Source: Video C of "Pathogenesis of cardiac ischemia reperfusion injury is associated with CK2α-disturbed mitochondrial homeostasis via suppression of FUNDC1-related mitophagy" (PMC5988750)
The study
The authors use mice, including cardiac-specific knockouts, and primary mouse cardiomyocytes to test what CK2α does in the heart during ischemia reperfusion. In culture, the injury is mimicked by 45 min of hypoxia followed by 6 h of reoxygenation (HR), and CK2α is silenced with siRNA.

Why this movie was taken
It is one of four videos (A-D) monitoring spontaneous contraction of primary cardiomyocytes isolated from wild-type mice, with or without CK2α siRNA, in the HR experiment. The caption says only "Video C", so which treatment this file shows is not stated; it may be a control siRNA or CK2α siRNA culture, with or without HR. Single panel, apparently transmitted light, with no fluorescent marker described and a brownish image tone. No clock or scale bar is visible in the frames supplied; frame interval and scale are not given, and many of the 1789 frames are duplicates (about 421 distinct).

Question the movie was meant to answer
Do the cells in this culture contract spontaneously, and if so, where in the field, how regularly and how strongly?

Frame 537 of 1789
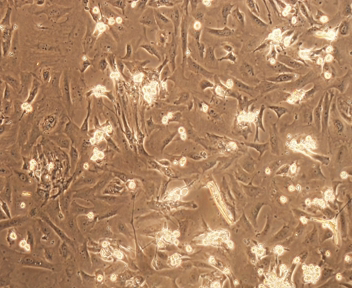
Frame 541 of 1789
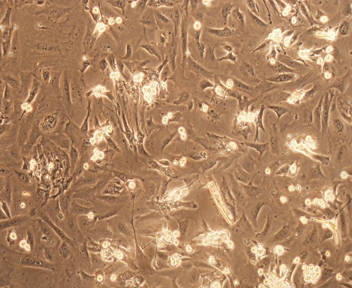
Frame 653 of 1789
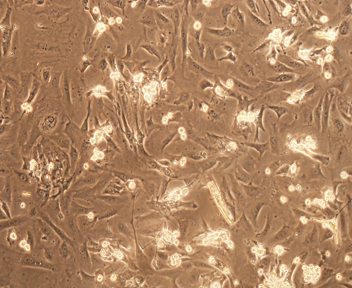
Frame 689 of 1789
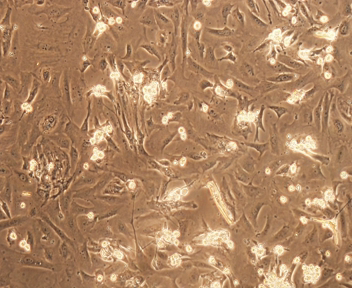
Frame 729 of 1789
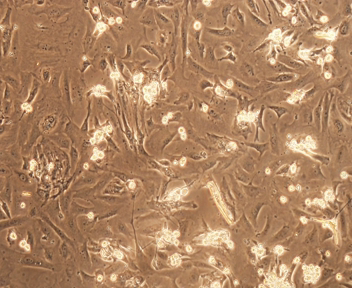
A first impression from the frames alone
Both skipped beats of the far clumps leave the same gap, about two normal cycles, as if a hidden rhythm keeps time through the skip. From the noted onsets, the far clumps contract near frames 523 and 751 around the first clear skip, and near 1522 and 1750 around the second. Both gaps are about 228 frames, or 2 x 114, and ordinary intervals here are about 105 to 114. After each skip the beat returns about where an undisturbed rhythm would put it, though the rest of the culture was led from elsewhere. One reading is that a local pacemaker kept its phase while its contraction failed (exit block), so it was not reset by the other wave. Known cardiac behaviour with protected foci makes this plausible. It does not fit easily with the simple view that a stray wave reset these cells. There are only two cases, onsets are good to a few frames, and the late beat near 1123 does not follow the pattern, so coincidence is quite possible.

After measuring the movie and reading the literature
Skipped heart-cell beats need no hidden clock
One corner group of heart-cell clumps twice missed a beat and returned about two cycles later, which a failed hand-over between neighbouring clumps can explain, although a weak local rhythm cannot be ruled out from motion alone.

The test that would settle this, voltage or calcium during the skips, cannot be run here, and there are only two clear skips in one culture. What follows is contraction order.

The first reader's timing is right. The far clumps contract at 523 and 751, then at 1522 and 1750, and are still while the rest of the culture contracts. Both gaps are 228 frames, to within about 6. Neither skip lies in the frozen stretches of the video.

The preferred reading is that these clumps mostly follow others. Of 12 dated far-clump beats, a right-hand clump moves first in 8, is tied in 3 and is later in 1. In both skips that clump contracts near its expected time, at 607 and 1612, but the far clumps do not answer. In the first, a single edge cell twitches to 0.18 of normal at 622, and again to 0.45 at 682 after the colony side has started its own beat. These look like excitation that reaches the edge and stops. That is inference. I also tested whether failure depends on direction: 2 of 12 right-first or tied starts failed, and 2 of 3 centre-first ones (p = 0.15), so I do not claim it.

Several measurements go against the preferred reading. At 1750, exactly a return beat, the far clumps move before the right-hand clump and the centre, the only such beat of 12. Lower-right clumps moved earlier still, at 1726 and 1738, but nothing shows that they triggered it. The culture's own two-beat spans over the skips are about 225 and 229 frames, which matches the gaps, but the far clumps lead the centre in 11 of 13 beats, so this is not an independent test. A reset rule predicts returns at 752 and 1731; the second was 19 frames later.

The hidden rhythm does no better. A kept mean phase predicts 733-735 and 1734; both returns are 16-18 frames late, only mild evidence (p = 0.06 each). A fixed period fits all the beats poorly, and no twitch appears at 637 or 1636, though silent depolarisation would not be seen. The equal gaps are not striking either: two culture spans agree within 6 frames 29% of the time.

Video B has gaps of 165-171 frames in one group in a disorderly rhythm; A and D show no clear skip, with noisy onsets. None of the paper's six figures plots beating of these cultures. Competing initiation sites in monolayers are already described (PMC4452796). What is left is one modest instance.

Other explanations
Local rhythm kept through the skip (first reader's reading), about 15%. For: two equal gaps; the far clumps lead R300 at 1750; they lead the centre in 11 of 13 beats, so they could drive it. Against: both returns are 16-18 frames late for a kept mean phase (mild, p = 0.06 each); a fixed-period grid fits all far-clump beats with RMS error 12.7 frames, +35 at 1123; no twitch at 637 or 1636; R300 contracts before them in most beats.
Reset of timing by the other wave, not exclusive with block: predicted returns 752 and 1731, observed 751 and 1750; fits the first and fails the second by 19 frames. A kept phase predicts about 733-735 and 1734. Two cases cannot separate them.
R300 as a protected clock: disfavoured. It is re-entered at 661 and next beats 90 frames later; after 1612 it next beats 144 frames later; fixed grid RMS 15.1.
Depolarisation without contraction: about 10%, not testable from motion.
Video artefact: under 5% for the two named skips, which lie outside the frozen runs.

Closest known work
Nearest opened: PMC4452796 (passages), neonatal rat monolayers in which several activation sites initiate beats within 30 s. Same: competing and shifting initiation. Different: calcium mapping, and the passages read describe no clump group missing a shared beat. Left as new: only the instance, two missed beats with equal gaps in one mouse culture. PMC3123623 (passages): cardiomyocytes joined through one fibroblast conduct several to tenfold slower; same fragile coupling, but delay and not missed beats in what I read. PMC12900431 (passages): phase resetting in spheroids and modulated parasystole, the theory a local rhythm would need. PMC9541716 (abstract; word search in a check found nothing useful): beat variability. PMC5081362 (abstract only) and PMC8178324 (abstract only) are related.

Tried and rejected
Fixed-period grids for the far clumps (RMS 12.7) and R300 (15.1) gave no good clock. Twitches at 637 and 1636: none. Direction-dependent block: tested, p = 0.15, not claimed. Too short a rest as cause of the failures: not supported. A third skip near 1225 as a refutation: dropped, video frozen. The centre's two-beat span as an independent test: dropped, because the far clumps usually lead the centre. Strict onset counts in Videos A and D: too noisy. Searches for parasystole and Wenckebach in cultures returned mostly clinical cases.

